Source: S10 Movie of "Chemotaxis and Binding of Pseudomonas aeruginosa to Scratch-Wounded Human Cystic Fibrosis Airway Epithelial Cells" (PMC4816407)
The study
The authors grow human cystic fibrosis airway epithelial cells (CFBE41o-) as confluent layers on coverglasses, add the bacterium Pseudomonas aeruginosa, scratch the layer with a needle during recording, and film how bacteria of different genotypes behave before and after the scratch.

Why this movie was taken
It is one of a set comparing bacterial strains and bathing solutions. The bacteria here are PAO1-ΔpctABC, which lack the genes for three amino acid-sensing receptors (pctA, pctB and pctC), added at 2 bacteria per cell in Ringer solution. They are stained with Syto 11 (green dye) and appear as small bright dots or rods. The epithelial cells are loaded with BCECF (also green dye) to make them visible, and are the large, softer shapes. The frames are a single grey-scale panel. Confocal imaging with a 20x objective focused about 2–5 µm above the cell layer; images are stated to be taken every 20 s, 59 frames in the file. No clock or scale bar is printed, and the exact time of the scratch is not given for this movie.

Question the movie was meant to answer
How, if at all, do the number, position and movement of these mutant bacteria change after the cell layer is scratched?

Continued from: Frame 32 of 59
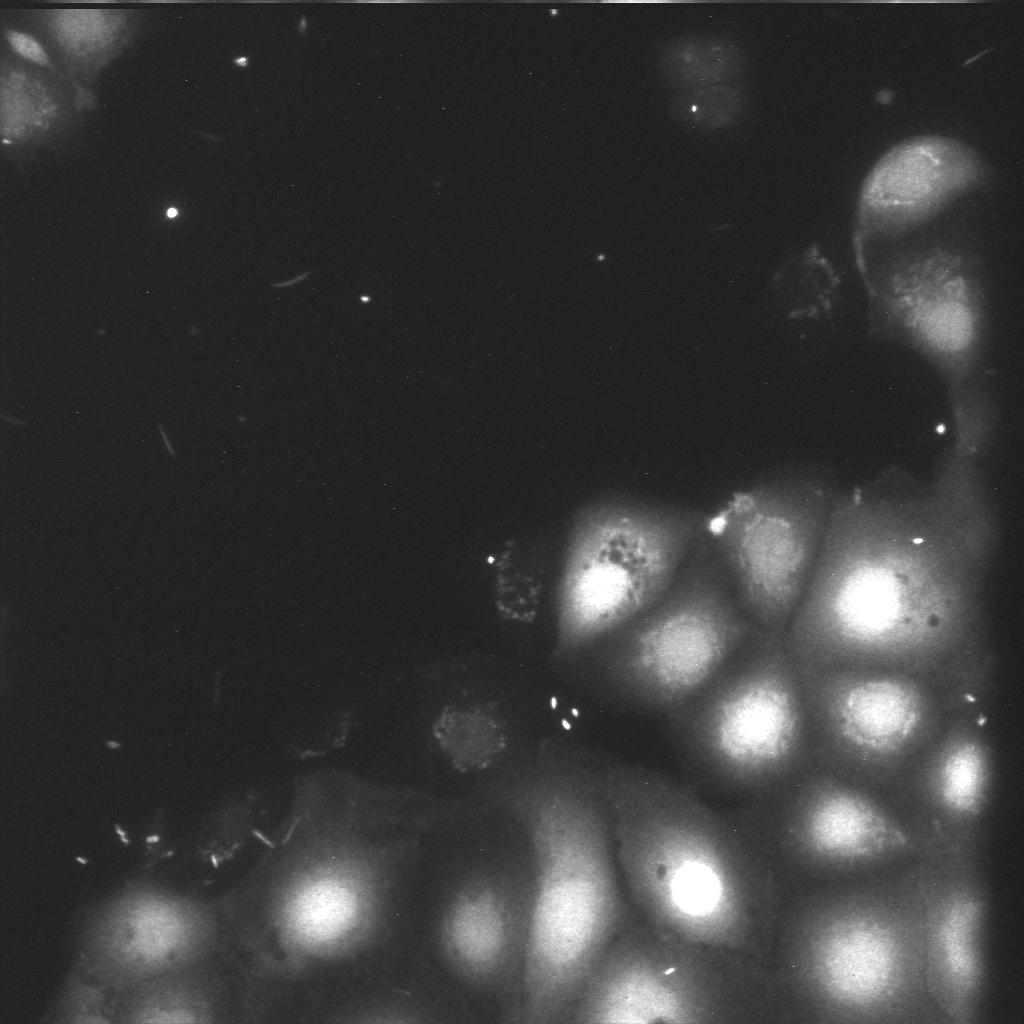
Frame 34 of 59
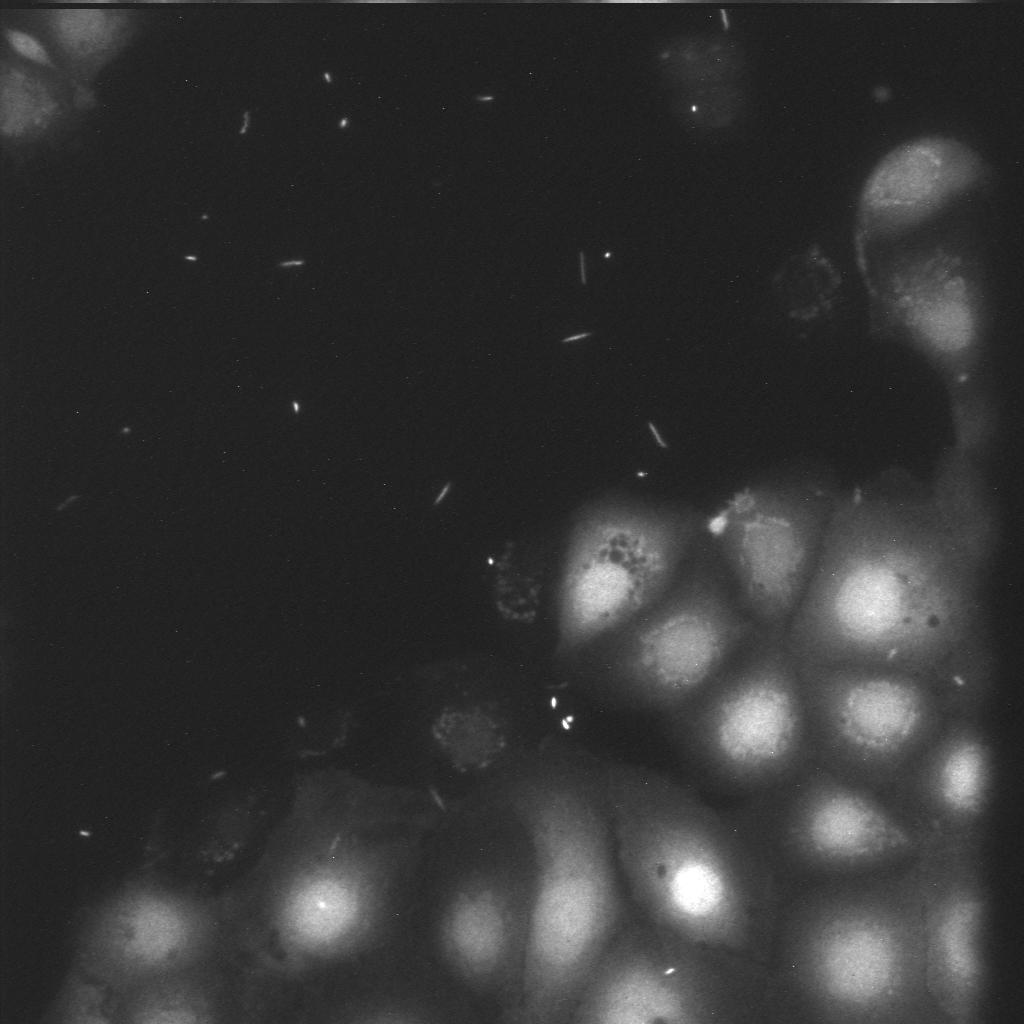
The group beside the lower-left remnants did not last, so the mutants were passing through that site rather than being trapped there. About seven rods became two or three within 20 s, and the one I called attached had also gone by 40 s. Dimming across the field cannot explain this, because fainter rods remain visible elsewhere.

Over the same interval, detectable bacteria in the open wound stay near seventeen, spread widely at mixed angles. Some traced kinked or zigzag shapes 20 s ago, probably swimmers wobbling or turning during the scan. Population exchange over the wound therefore continues, without convergence on leaking cells.

In the anchored trio, the recent arrival keeps its exact place, while the older lower member moves about a body length until it nearly touches the newcomer. The older attachment is therefore loosening, perhaps to a flexible tether, or moving by type IV pilus twitching. The dots at the torn remnant, isolated top cell and lowest cell hold. The dot over the intact lower-left cell is distinguishable again as BCECF signal falls, fitting masking, though it may be a new arrival.

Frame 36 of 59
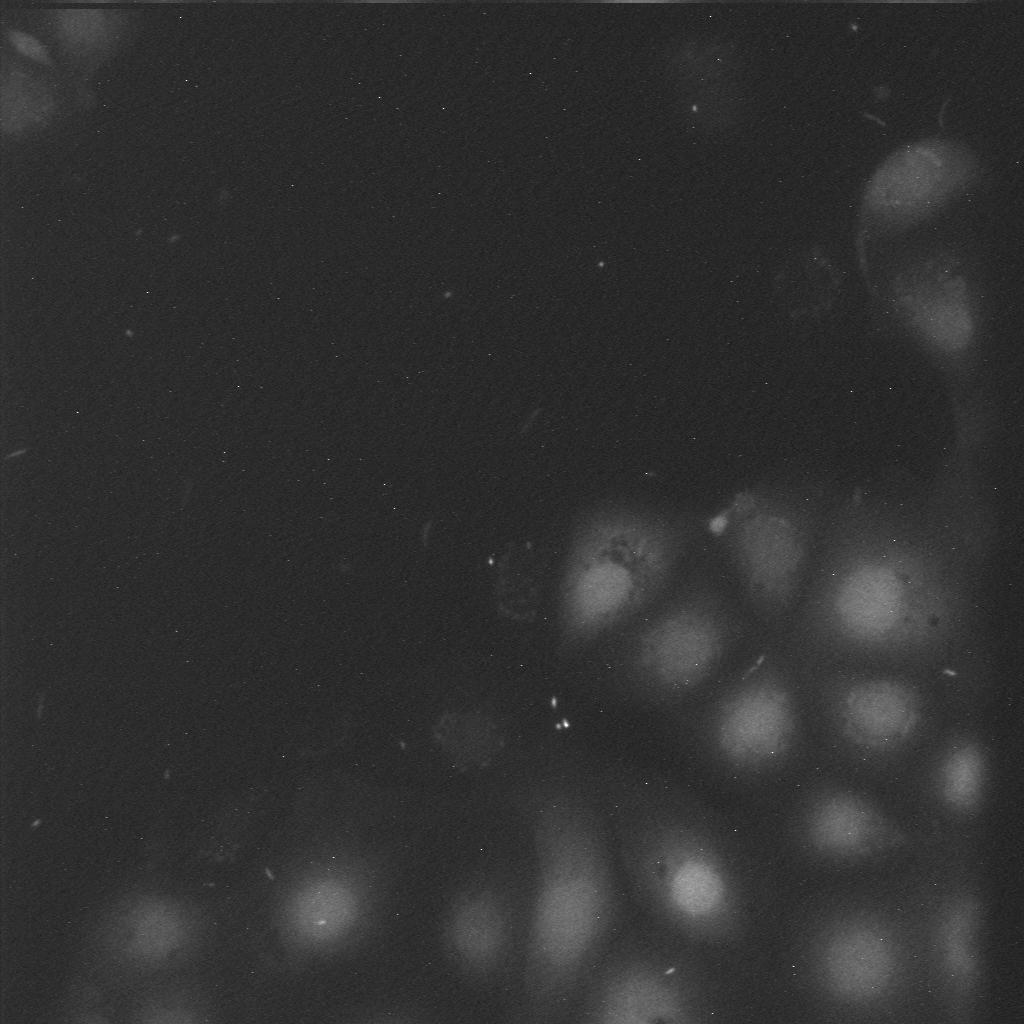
The mutants remain transient over the wound: roughly eighteen bacteria fall to about fourteen within 20 s, while the attached bacteria and epithelium dim only slightly. Few rods match between frames, so most probably keep swimming through the focal plane without being retained. In the next 20 s the whole field dims and blurs, attached bacteria included, through reduced detection or an upward focus shift; bacterial numbers hardly change and this does not show BCECF leakage.

In the trio, the older lower member shifts about a body length toward the upper one, then swings to the far side of the newcomer, which has not moved. This reversal favours a flexible tether over directed twitching. The dot over the intact lower-left cell also shifts slightly and now appears rod-like, so it is either loosely held or replaced. The dot below the isolated top cell still wavers near one place in the open wound. The other long-held dots persist.

A curved streak between intact right-hand cells suggests a turning swimmer, so motility is not confined to the wound. No convergence on damage is visible.

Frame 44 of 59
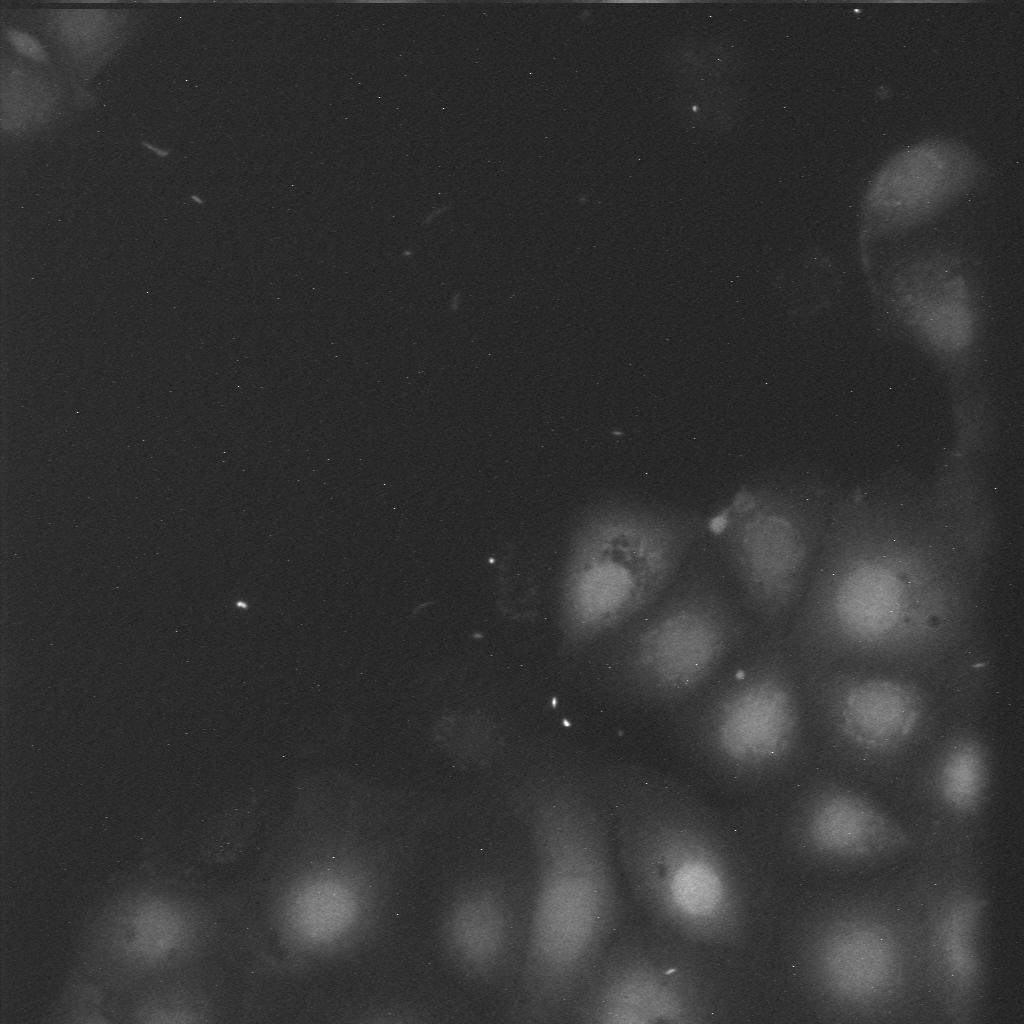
The mutants still exchange over the wound without building up there, even about seven minutes after the injury. Detectable bacteria in the open area fall to about nine, rise to seventeen, then drop to roughly ten in the last 20 s. Most cannot be matched between frames, and several trace bent or curved streaks, so swimmers probably cross the focal plane and leave. A few instead creep a body length or less per 20 s, including one leaving the vacuolated margin cell, and they tend to move away from the lower epithelium as if in weak flow. The torn cells draw no lasting cluster: their leak may have been diluted by now, or these bacteria may respond weakly without the three receptors, though no control strain is shown here.

In the trio, the older lower member fades beside the newcomer within 20 s and is gone by 60 s. Long attachment was therefore reversible, and the newcomer has taken its place in the pair. The dot over the intact lower-left cell wanders to the edge of the cell body and is lost within about two minutes. The upper pair member and the dots at the torn remnant, isolated top cell and lowest cell persist.

Intact cells retain BCECF. The margin has not advanced; the rounded upper-right margin cell even draws back slightly more. Epithelial wound closure typically takes hours.

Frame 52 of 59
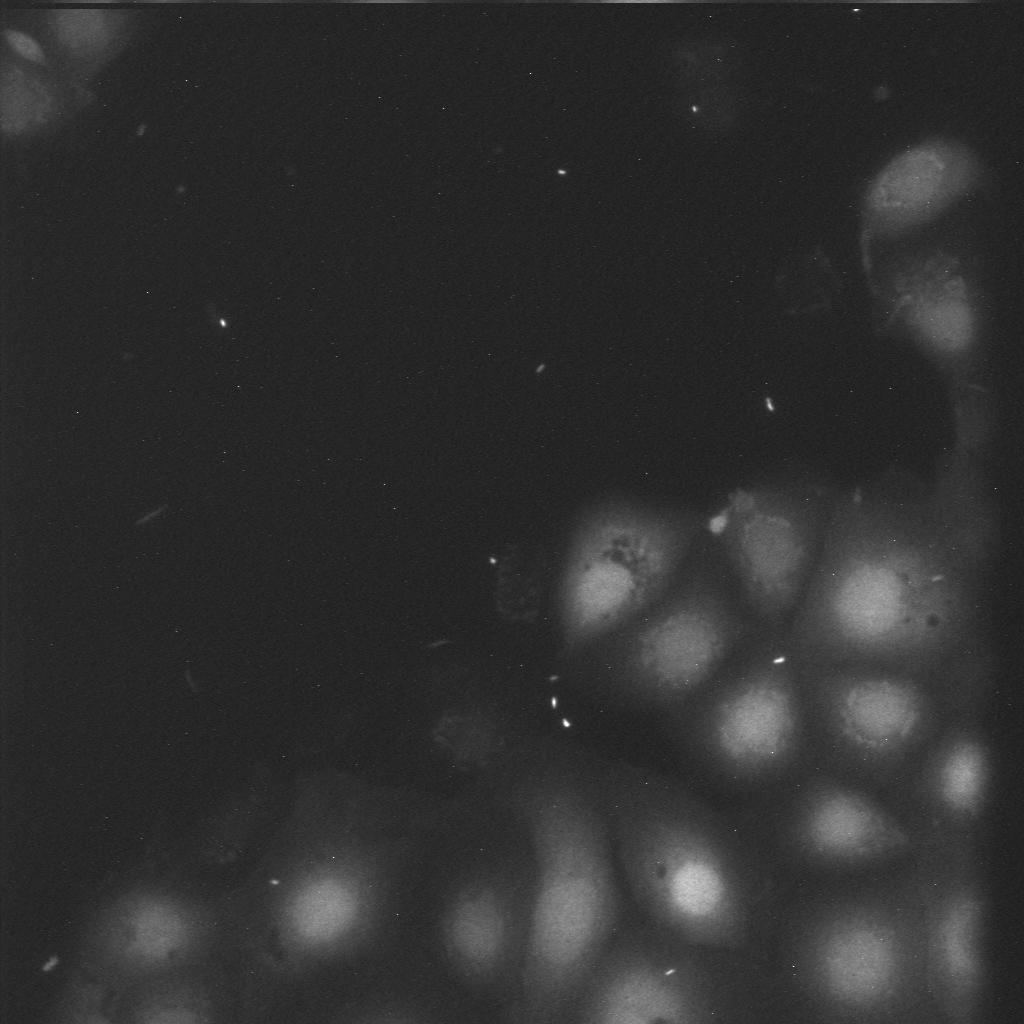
The mutants are still mostly visitors nearly ten minutes after wounding, but a few more are being held, and not because of damage. One bacterium lands in open denuded space below the isolated top cell and keeps its place for about 100 s, far from any torn remnant, probably adhering to exposed glass or residual matrix. Another joins the anchored pair for about 100 s, shifting around the upper member and then lying slightly apart. Repeated loose capture there suggests a sticky site or trailing material.

What looks like one rod creeps steadily over 160 s from between the right-hand cells across the right-hand vacuolated cell, about ten body lengths in all. Several other bacteria, over the wound and over the lower-left cells, creep in roughly the same direction at up to a similar speed, so weak flow explains it better than pilus-driven twitching.

About ten bacteria lie scattered over the wound, as before; several near the torn remnant at the interval's start soon leave. The anchored pair and the dots at the torn remnant, isolated top cell and lowest cell persist, intact cells keep BCECF, and the wound margin does not advance.

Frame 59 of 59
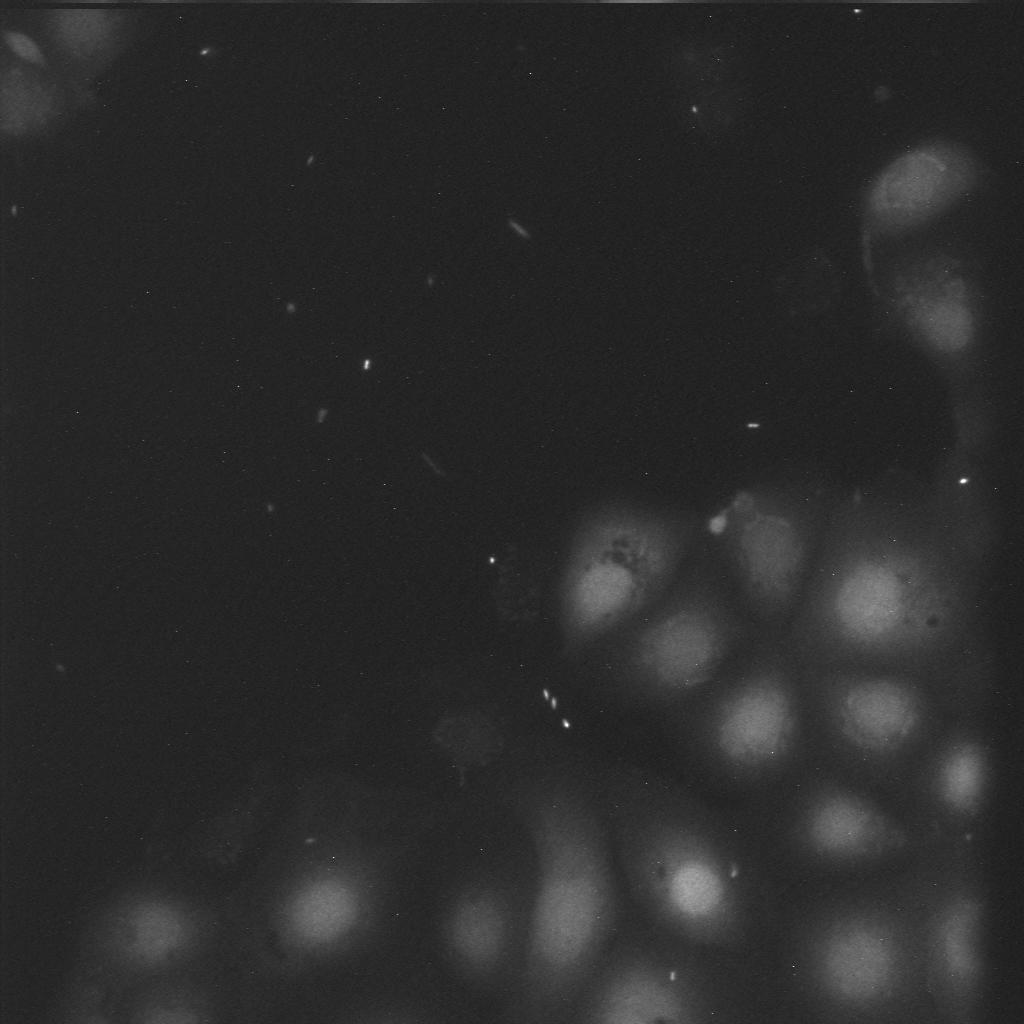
The mutants end the movie, about 12 minutes after the scratch, still exchanging over the wound without accumulating at torn cells. Roughly a dozen lie scattered over the denuded area, few matched between frames.

The newer attachments prove reversible. The bacterium below the isolated top cell shifts after about 60 s and is gone by 120 s, so it adhered more loosely than I suggested. The visitor at the anchored pair disappears, then it or another lies beside the upper member again, which supports repeated loose capture. The bacterium at the lowest cell changes angle, as if pivoting.

The rod that crossed the right-hand vacuolated cell, if still the same one, keeps going the same way for 140 s, toward the wound margin beyond that cell, without turning back. Its steady course, shared by other slow bacteria, again favours weak flow over pilus twitching.

Intact cells retain BCECF and the margin hardly moves. The absence of lasting recruitment fits poor amino acid sensing, but dilution or low bacterial numbers could contribute, and only comparison strains can assign it to PctABC.

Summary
Cystic fibrosis airway cells form a barrier and retain BCECF while their membranes are intact. *P. aeruginosa* swims above them by flagellum and sometimes attaches. From 0:00 to about 7:00, roughly a dozen mutants are visible over unwounded cells: many that can be followed drift slowly one way, especially in the first five minutes, a few stay held, and none gather. Between about 7:00 and 7:20 the needle strips most cells from the upper left and centre. Torn margin cells lose diffuse BCECF, leaving granular remnants, and one fails later, by 8:00. They presumably also release amino acids and other metabolites.

Bacteria over the wound rise to about twenty by 8:40, stay mostly between twelve and nineteen until about 11:40, then fluctuate around ten. About seven appear beside the lower-left remnants at 10:20, but only two or three remain 20 s later. A few stay attached until 19:20. Most surviving cells keep BCECF. The wound does not close, and the upper-right margin cell recoils and rounds.

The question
The scratch changes the mutants' number and movement without lasting recruitment. The area later denuded holds about seven detectable bacteria per frame beforehand, up to about twenty at frame 27, and about nine in frames 47–59. Before the scratch they are mostly compact dots, and those matched between frames share a slow drift. Afterwards a quarter to a third are streaked for the first four minutes, against about one in twenty before, and few can be matched, as expected of faster swimming. A slow shared drift returns late, in another direction. Their positions stay scattered: the one group near torn cells (frame 32) disperses within 20 s.

In the companion wild-type movie in Ringer (S9), detections over the wound climb from about 25 to over 90 in some eight minutes, and dozens crowd a torn cell. The mutant shows nothing comparable. Needle-driven flow, focus shifts and the darker background cloud its brief rise, and S9 uses GFP rather than Syto 11. Attribution to PctABC loss needs complemented bacteria and matched repeats.

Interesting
1. Three bacteria settle within 20 s (frames 28–29), at the torn remnant, over the isolated pair at the top and beside the anchored pair, and all apparently hold to frame 59. The anchored pair's older lower member leaves by frame 38, and later captures release. Adhesion might be firmer soon after wounding, but the third site is not a torn cell. Low confidence: few events, uncertain identity. Test: measure residence times with faster imaging, using pilus and flagellar mutants.

2. The upper-right margin cell pulls its free edge inward and rounds, fastest up to about frame 32 and slowly until the end, keeping about half its BCECF signal relative to an intact neighbour. This could be actomyosin contraction after losing neighbours, or passive detachment. The shape change is fairly certain, the cause not. Test: image F-actin and membrane, with and without a myosin inhibitor.

3. Some cells lose dye late: the margin cell by frame 25, the upper cell of the isolated top pair more gradually. Both fall relative to an intact neighbour, so general dimming is not the cause. Membranes may fail or leak slowly, prolonging metabolite release. Moderate confidence. Test: add propidium iodide and record BCECF at its pH-insensitive excitation.

